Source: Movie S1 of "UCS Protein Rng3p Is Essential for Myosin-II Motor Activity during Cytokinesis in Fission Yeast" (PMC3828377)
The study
The authors use genetics, live imaging and biochemistry to ask how Rng3p, a UCS-family protein that binds myosin motors, relates to the function of fission yeast myosins, including the myosin-II Myo2p.

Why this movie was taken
It is an in vitro actin filament gliding assay; no cells are in view. Full-length Myo2p was over-expressed in and purified from wild-type cells (left panel, labelled wild-type) or temperature-sensitive rng3-65 mutant cells (right panel, labelled rng3-65). Both had grown for 12 hours at 37°C, the temperature used to disable Rng3p in the mutant. Motors were fixed to a nitrocellulose-coated coverslip at equalised concentrations. The bright objects are chicken skeletal muscle actin filaments labelled with rhodamine phalloidin; the myosin itself is not visible. The buffer held 1.5 mM ATP and 0.5% methyl-cellulose, which keeps filaments near the surface. Filmed at room temperature, one frame every 2 s, 31 frames (about 1 min). No scale bar or clock is shown.

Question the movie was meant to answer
How do actin filaments behave on Myo2p from each of the two strains, and do the two panels differ?

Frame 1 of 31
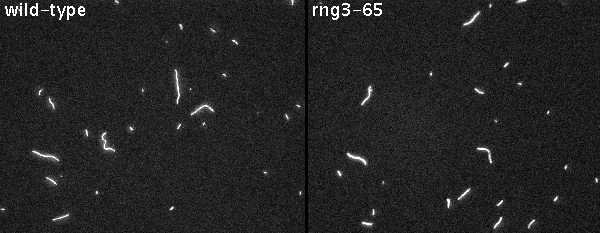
Myo2p is the myosin-II that helps build and constrict the fission yeast cytokinetic ring, and here it works outside the cell, fixed to a coverslip beneath rhodamine-phalloidin-stabilised actin filaments. In each ATPase cycle an active head binds actin, swings as it releases phosphate and ADP, then detaches when new ATP binds. Because the motor is anchored, the filament moves instead, normally with its pointed end leading. Each myosin-II head holds actin only briefly, so steady gliding needs several working heads along a filament.

UCS proteins help fold or stabilise myosin motor domains in other systems. The test is whether Myo2p made in cells with disabled Rng3p still carries working heads once purified. With motor concentrations equalised, a difference in gliding would point to motor quality rather than quantity, though inactive heads that grip actin could also act as brakes.

Both surfaces now hold sparse, separate filaments, from near-point fragments to long polymers, so both strains start with comparable substrate. Some are bent, including a sinuous one on wild-type Myo2p and a hooked one on rng3-65 Myo2p. Such bends could come from motor forces, local tethering or thermal bending. Methyl-cellulose can keep even unbound filaments near the glass, so one frame cannot show attachment or motility.

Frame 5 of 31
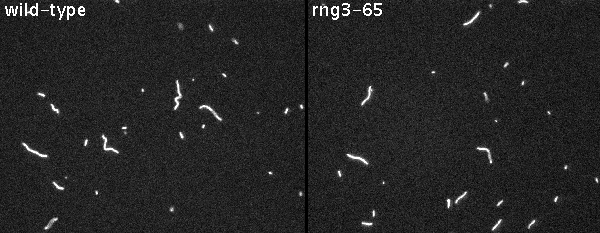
Wild-type Myo2p is driving actin along the glass. Over these 8 s, several long filaments advance lengthwise, the body following the leading end, which is the signature of motor-driven gliding rather than drift. The arched filament passes through its own bend and straightens behind it, while the sinuous one slides forward and loses some of its curves. Another filament buckles because its rear keeps advancing faster than its front. Probably a weakly cycling head or a surface tether holds the front while active heads behind keep pushing. Not every short filament travels, so some may be held or have too few working heads.

On rng3-65 Myo2p most filaments, including the hooked one, keep nearly the same place and shape. One short filament does slide lengthwise, by about a quarter of its length, toward a stationary neighbour. A few others pivot or shift, and one near the hooked filament swings and dims, probably because part of it lifts from the surface. The mutant motor surface therefore retains actin but moves it little. Heads that bind without productive cycling could explain this, as could too few active heads working against nonspecific tethers; the frames cannot separate these.

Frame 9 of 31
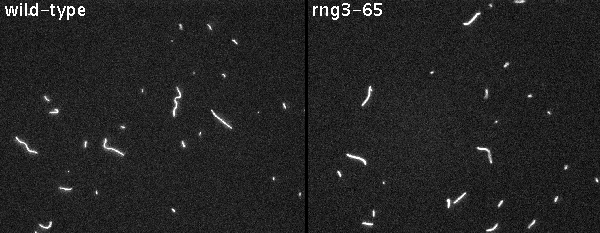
Wild-type Myo2p keeps actin gliding, and because neighbouring filaments move in different directions, bulk flow cannot explain it. Each filament's polarity probably sets its direction. The arched filament advances nearly half its length in 8 s and ends almost straight. The sinuous one advances only about a quarter, its body threading through a kink that stays in place, so heads along the path probably guide each segment where the last one passed. Such unequal speeds suggest that the balance of driving heads and drag varies locally. One short filament folds into a hairpin as its front curls back and starts to lead the other way, probably because its free tip swung onto heads beside its own body. A few fragments still do not travel.

On rng3-65 Myo2p the hooked filament and most others remain in place. However, one longer filament slips a little lengthwise and curves, and a fragment shifts mostly in one early step before slowing. The slip may reflect a few working heads; the fragment's step could equally be diffusion between attachments. Mutant motility looks severely reduced, but perhaps not abolished.

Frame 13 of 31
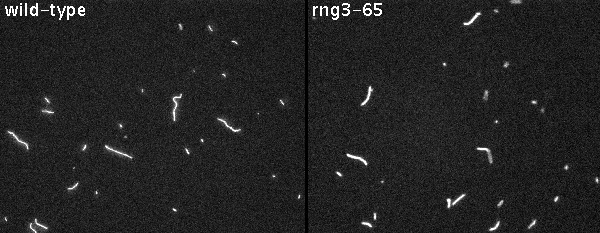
Wild-type Myo2p keeps driving actin along its own axis, with each body following the path of its leading end. The originally sinuous filament pulls its remaining hook through the bend and ends straight, advancing about a quarter of its length. The once-arched filament, already straight, advances about a third, and its front now veers onto a new heading, probably because thermal motion of the free tip decides which heads bind next. The short hairpin opens as its long arm slides away and the folded end trails out behind it, completing a U-turn in which the body followed the front round. The filament that buckled at the start creeps more slowly than its neighbours, only about an eighth of its length at its front, with its zigzag bends still in place, so something along it probably still adds drag.

On rng3-65 Myo2p most long filaments stay put, including the hooked one, whose fainter arm suggests it is partly free while the other arm is held. One or two shift slightly lengthwise. Fragments move more, but in uneven hops and changing directions, which fits intermittent attachment and diffusion better than gliding. The mutant surface still holds actin but generates little sustained movement.

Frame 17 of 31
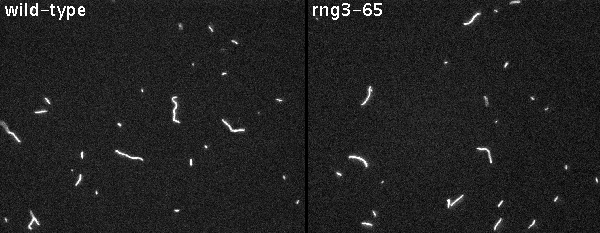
Wild-type Myo2p keeps most long filaments gliding steadily, which requires heads that bind, stroke and release repeatedly. The filament nearing the field edge advances by nearly half its length, and the originally sinuous one, now straight, by about a third. The once-arched filament slows to about a sixth while its body threads through the bend its front has just made. A shorter filament turns as its front veers and its body follows, and another glides the opposite way to the arched one. Two other filaments run into each other and cross without stopping, so contact with another filament does not block the heads. The buckled filament still creeps. Some fragments stay fixed, so immobility is not unique to the mutant surface.

On rng3-65 Myo2p the hooked and S-shaped filaments do not advance. The curved filament slips slightly and bends more. The filament that had slipped near the field edge straightens, slides back past its starting place, then begins to move forward again. A filament of fixed polarity that has not turned round should not reverse on myosin-II, so diffusion along weak contacts is the likelier cause. The hooked filament's arm sharpens along with several fragments, suggesting a focus change, so its earlier faintness is weaker evidence that it was free.

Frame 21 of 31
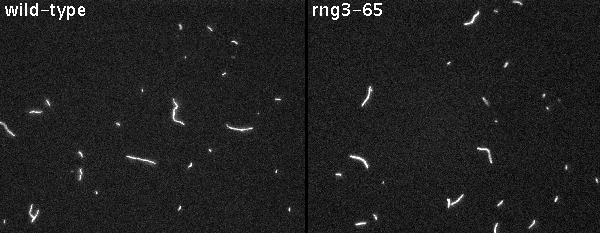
Wild-type Myo2p still propels actin, now driving two long filaments by roughly a third to nearly half their length. One ends almost straight, and the other smooths its sharp bend into a shallow arc, as expected when the body is drawn along behind its front. Other filaments glide the opposite way, and the two that crossed slide on over each other. The buckled filament creeps on, now with its front round a corner, so its drag is probably still high. One short filament advances evenly, then halts as a dim gap appears mid-length. This could be motor-driven severing, or a segment lifting out of focus; its two halves have not separated.

On rng3-65 Myo2p the hooked and S-shaped filaments remain in place, and the curved filament that had been slipping barely advances. A short filament shifts lengthwise only late in the interval, and a fragment makes most of its displacement in one hop. The filament that had reversed near the field edge moves forward by about a third of its length and starts to leave the field. Rare productive heads or brief release and diffusion could explain these moves, but none has yet shown the sustained, one-way gliding seen on wild-type motor.

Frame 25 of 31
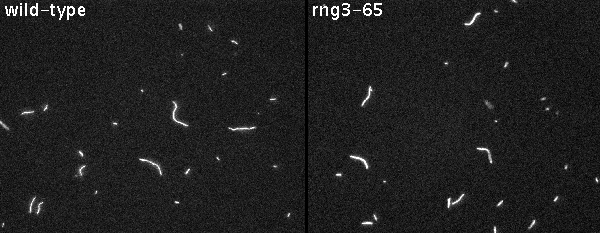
Wild-type Myo2p still glides most actin, but not uniformly. The originally sinuous filament, long since straight, advances nearly half its length while its front curves onto a new path. The once-arched filament almost stops and develops small ripples, probably as heads keep pushing against a local hold. The buckled filament creeps on, its corner rounding into a gentler curve but staying in the same place. The two filaments that had crossed come apart as their trailing ends slide off each other, neither having been stopped by the other. The short filament's mid-length gap has closed and it is turning and moving again, which argues against severing.

On rng3-65 Myo2p the hooked, curved and S-shaped filaments stay put, and one dim filament blurs, probably partly lifted off. One short filament slides lengthwise by over half its length, fastest at first, but this only carries it back to where it lay before its recent shift. Going out and back along the same line without turning round fits one-dimensional diffusion on weak contacts better than polar gliding. The filament at the field edge moves further out of view the same way as before, so a few working heads there remain possible.

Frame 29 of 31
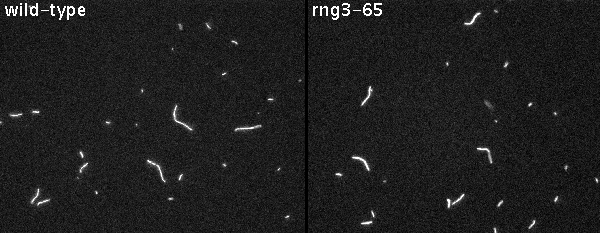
Wild-type Myo2p continues to glide actin in several directions, with local speeds that keep changing. The rippled filament that had almost stopped advances about a fifth of its length and smooths out, so whatever held it has probably let go. The previously fast long filament slows to about a quarter of its length and gains a kink, as drag or engaged heads probably vary along its path. The slow, buckled filament draws in its curled rear but still passes round a corner in the same place. That corner may simply be the track its front laid down, with heads guiding each segment along it. The pair that had crossed still moves the same way while their fronts diverge. A few fragments still do not travel.

On rng3-65 Myo2p the hooked and S-shaped filaments stay put, and the curved one shifts only slightly. No short filament repeats the earlier out-and-back slide on that scale. One fragment hops, then stops and sharpens while its neighbour drifts the other way, which favours diffusion and recapture over directed gliding. The mutant motor's movement remains sporadic.

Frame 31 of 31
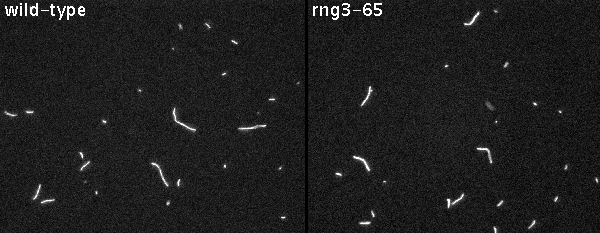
Wild-type Myo2p is still cycling productively as the movie ends. In these 4 s two of its long filaments each advance about a sixth of their length, while two shorter ones glide the opposite way, one by about a third of its length and one by about two-thirds. The kinked long filament smooths as its body follows its front, and the buckled one still creeps round its lasting corner. A few fragments stay fixed.

On rng3-65 Myo2p the hooked filament holds still, and the S-shaped one straightens a free tip without travelling. One short filament creeps slightly lengthwise, but it has already slid both ways, so this need not be motor work. Two neighbouring fragments shift the same way, one in a single hop, which fits release and recapture better than gliding.

Over the minute, mutant-derived motor retains actin but rarely moves it, and when it does the motion often reverses. Because the defect persists at room temperature after purification, heads made without functional Rng3p are probably lastingly impaired, although this assay cannot separate misfolded, inactive heads from ones that grip and brake.

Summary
Myo2p heads fixed to glass bind actin, stroke, and release when ATP binds, so actin glides when enough heads cycle productively. On wild-type Myo2p, long filaments glide along their own axes in different directions through the minute. By 16 s, the arched filament has almost straightened and the initially sinuous one has lost most of its curves. An initially straight filament buckles within 8 s and then creeps along. By 32 s two filaments have run into each other and crossed; by 48 s they have come apart, and one long filament has largely left the field. At 60 s gliding continues, with local slowing and a few fixed fragments.

On rng3-65 Myo2p, the hooked and S-shaped filaments hold their places from 0 to 60 s. A curved filament slips slightly, one short filament slides by over half its length and lodges near another, two filaments slide back and forth, and fragments hop. The mutant-derived motor surface therefore retains actin but seldom moves it, probably because few heads cycle productively.

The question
The panels differ clearly. Of the longer filaments that could be followed well inside the field, all ten on wild-type Myo2p kept moving, typically by about a quarter to a third of their length every 8 s and in a persistent direction. Six of seven on rng3-65 Myo2p barely moved, and the median displacement was about fifteen times smaller. Frames 1, 9, 17, 25 and 31 show this well: from frame 1 to 9 the wild-type arched filament travels most of its own length, while the mutant hooked filament hardly changes. The movie answers the behavioural question clearly. It answers the mechanism only partly. Equalised concentrations suggest that Rng3p affects motor quality. The frames do not separate inactive heads from braking heads, nor heads made badly from heads lacking Rng3p as a partner in the assay, since Rng3p has been reported to activate gliding by this myosin (cited in PMC9331494). They show no replicate preparations, and without a scale bar absolute speed cannot be given.

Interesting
First, a short rng3-65 filament near the lower edge slips one way by frame 11, slides back by frame 15, and then moves forward again until it has nearly left the field by frame 25. Another short filament nearby shifts lengthwise between frames 19 and 21 and is back by frame 25. Reversal without turning round suggests diffusion along weak contacts more than polar gliding. The filament that slides and lodges near a neighbour moves only one way, so it is the better candidate for a few working heads. Confidence is moderate; polarity-marked actin and faster imaging would test it.

Second, several short fragments stay fixed even on wild-type Myo2p. Rigor-like dead heads, perhaps produced by growth at 37°C or by purification, could hold them, or the bare surface could. Confidence in the cause is low. With muscle myosin fragments, removing ATP-insensitive heads by sedimentation with actin and ATP raised the motile fraction (PMC6494787); the same step here, and motor grown at a lower temperature, would help.

Third, a straight wild-type filament buckles as its rear overtakes its front, then creeps while others glide faster. Local braking heads may resist active ones. The corner it later rounds formed where its own front turned, so that bend may only mark its track. Confidence is moderate for local resistance, low for its source. Mixing wild-type with rng3-65 Myo2p would test whether mutant heads brake gliding.

